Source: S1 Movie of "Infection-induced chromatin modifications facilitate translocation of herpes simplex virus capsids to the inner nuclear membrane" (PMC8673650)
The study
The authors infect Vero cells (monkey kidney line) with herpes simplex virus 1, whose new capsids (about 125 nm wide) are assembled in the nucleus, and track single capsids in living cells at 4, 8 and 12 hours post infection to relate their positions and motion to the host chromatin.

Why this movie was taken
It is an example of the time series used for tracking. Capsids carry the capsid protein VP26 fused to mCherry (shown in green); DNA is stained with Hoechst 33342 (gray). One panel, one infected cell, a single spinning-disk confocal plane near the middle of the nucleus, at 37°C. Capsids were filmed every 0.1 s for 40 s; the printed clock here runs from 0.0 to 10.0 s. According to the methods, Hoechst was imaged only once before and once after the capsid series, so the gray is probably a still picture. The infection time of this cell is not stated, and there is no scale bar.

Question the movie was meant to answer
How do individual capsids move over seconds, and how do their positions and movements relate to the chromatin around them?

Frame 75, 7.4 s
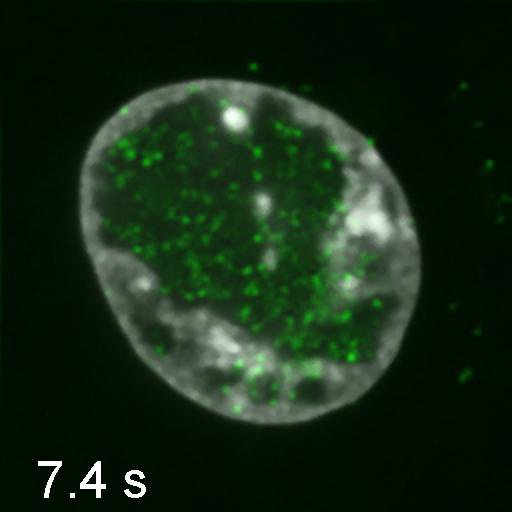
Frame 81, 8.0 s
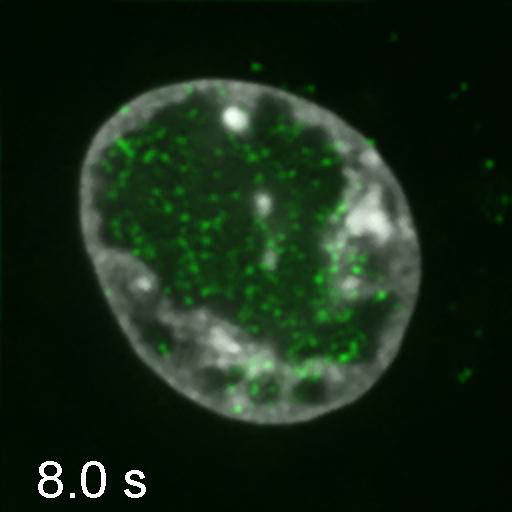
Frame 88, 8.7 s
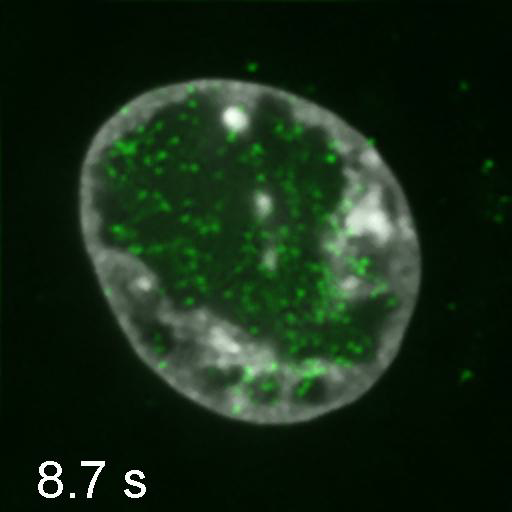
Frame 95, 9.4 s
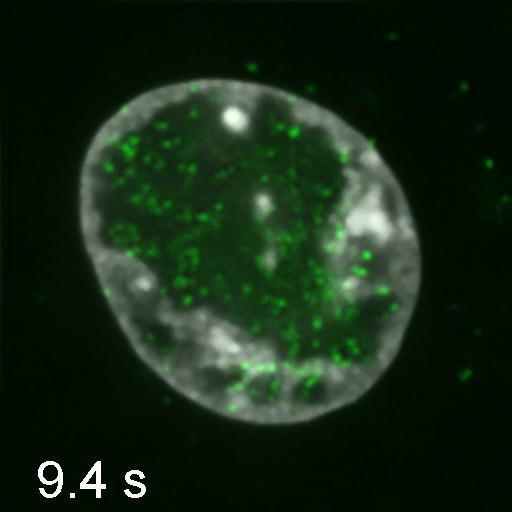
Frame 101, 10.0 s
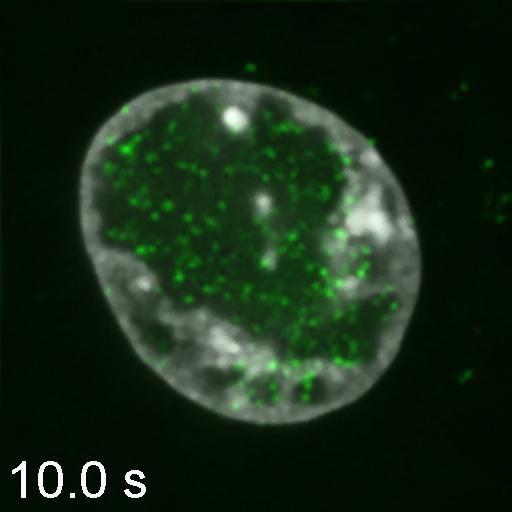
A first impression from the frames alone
A nearly empty chromatin pocket fills in order from its compartment side. Frames (notes 17-19): the pocket is almost empty at 8.0 s. Signal over the border strengthens from about 8.1 s, enters the pocket at 8.3-8.5 s and forms a row joining border and pocket by 8.6-8.7 s, which then shortens and lengthens. Inference: the order suggests an intermittently used opening, or a wall that briefly gives way, rather than pockets that are permanently sealed.

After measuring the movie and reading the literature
Two virus particles enter a chromatin hole separately
In one filmed cell, a nearly empty hole in the host chromatin gains about two virus particles in the last second and a half: one moves in from the hole's side wall and the other brightens in the middle of the hole, so the film does not show ordered filling from the main virus compartment.

Limits first: this is one event in one pocket of one cell; chromatin was a still and only one plane was filmed, so neither an opening nor motion through the plane can be tested.

Newly made herpes capsids diffuse in the central compartment of the nucleus and must get through host chromatin to leave. The first reader saw a dark hole in the lower chromatin fill from its compartment side and suggested an intermittent opening.

The filling is real. Mean signal in the hole stays near 21 for seven seconds, is about 24 in frames 71-84, and is 37 in frames 85-101, while the bottom and right walls stay flat. The order is not confirmed: neither of the two capsids is seen coming in-plane from the compartment-side border. One is at the left wall, between this hole and its neighbour, and moves inward from frame 86; it links back to a spot in that wall at frame 64. The other brightens in mid-hole over frames 84-86 with no earlier signal between it and the border, which fits arrival from above or below. The row is these two close together; at frame 92 they are apart again.

Border signal was just as strong in the first two seconds without filling, and the border-then-pocket lag is matched by 32% of circular shifts. Some measurements go against me. Border spots did stand at the hole's top edge in frames 80-83, just before the second capsid appeared; left-wall signal predicts entry no better; and my sudden-appearance test did not flag the second capsid. A fast step from the border therefore remains possible, though steps of 12 px or more are at most 5 of 667.

The simplest account is ordinary diffusion into a three-dimensional hole by whatever side capsids happen to be near. Step sizes agree with the paper's diffusion curves (S4 Fig) if the camera pixel was doubled, which is inferred. A fixed narrow channel in the left wall cannot be excluded.

The source paper reports such exchange in bulk, with crossing probabilities in both directions (Fig 2D), and discusses channels too small to see. Earlier work describes channels in fixed or frozen cells and simulated passage, and later work measures corrals by tracking. I found no paper following one pocket, but two capsids add an example rather than a phenomenon. Fast volumes with live chromatin, counting entries by side, would be needed to go further.

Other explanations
1. Intermittent opening or yielding wall on the compartment side, about 5%: for it, border spots at the pocket's top edge in frames 80-83; against it, A comes from the side, no significant border lag, similar border brightness in frames 1-22 without filling. Chromatin opening itself is untested. 
2. B crossed from the compartment-side border in one or two fast steps while A came from the side, no opening needed, about 17%: for it, the top-edge spots; against it, B's dim start at 10 px depth and the rarity of 12-px steps (at most 5 of 667). 
3. A fixed sub-resolution channel in the left wall, about 15% as an addition to the main explanation (not exclusive): for it, three groups of left-edge visits; against it, one wandering capsid gives the same. 
4. Artefact (focus, display, denoising, compression), under 3% for the rise: bottom and right walls stay flat and the compartment does not rise. Compression does limit single-pixel onset times.

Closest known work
Nearest: PMC8673650 (source, opened): capsids cross the chromatin border in both directions by diffusion, in 28 cells per time point. Left over as new: only the path of two capsids into one pocket, an example and not a new phenomenon. 
PMC5378911 (opened, passages): channels at least 200 nm wide in marginalised chromatin, frozen or fixed cells; no live entry. 
PMC6832731 (opened, passages): simulated random walks in interchromatin channels, stationary chromatin; no tracks. 
PMC10373338 (opened, passages): live tracking, mean corral diameter 1.75 um; no exchange between particular pockets. 
PMC5755504 (opened, passages; review): cites Bosse 2015 on diffusion through enlarged interchromatin domains; that original was searched for, not found and not read. 
PMC3471959 (search abstract only): passive micron beads hop between cages in nuclei under applied force; different particle and drive.

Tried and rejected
Border signal as predictor: rejected (same level in frames 1-22; shift test 0.32; about 0 before frame 81). Detrended lag correlation reached 0.6 at the largest lag, two slow trends. Left-wall signal as predictor: also rejected (-0.54), so my reading rests on spot paths and not on a wall-to-pocket correlation. Sudden-appearance count: 2 in the right pocket (54 spot-frames), 5 in the left (172), neither flagging B; the f92 flag is the pair separating. Vertical kymograph looks like entry from above; the sideways one shows a track from the left wall. Early-late Hoechst difference 1.5 in the region and 1.8 in the nucleus: uninformative for a still. Automatic link of A after frame 91 jumps to B and was not used.

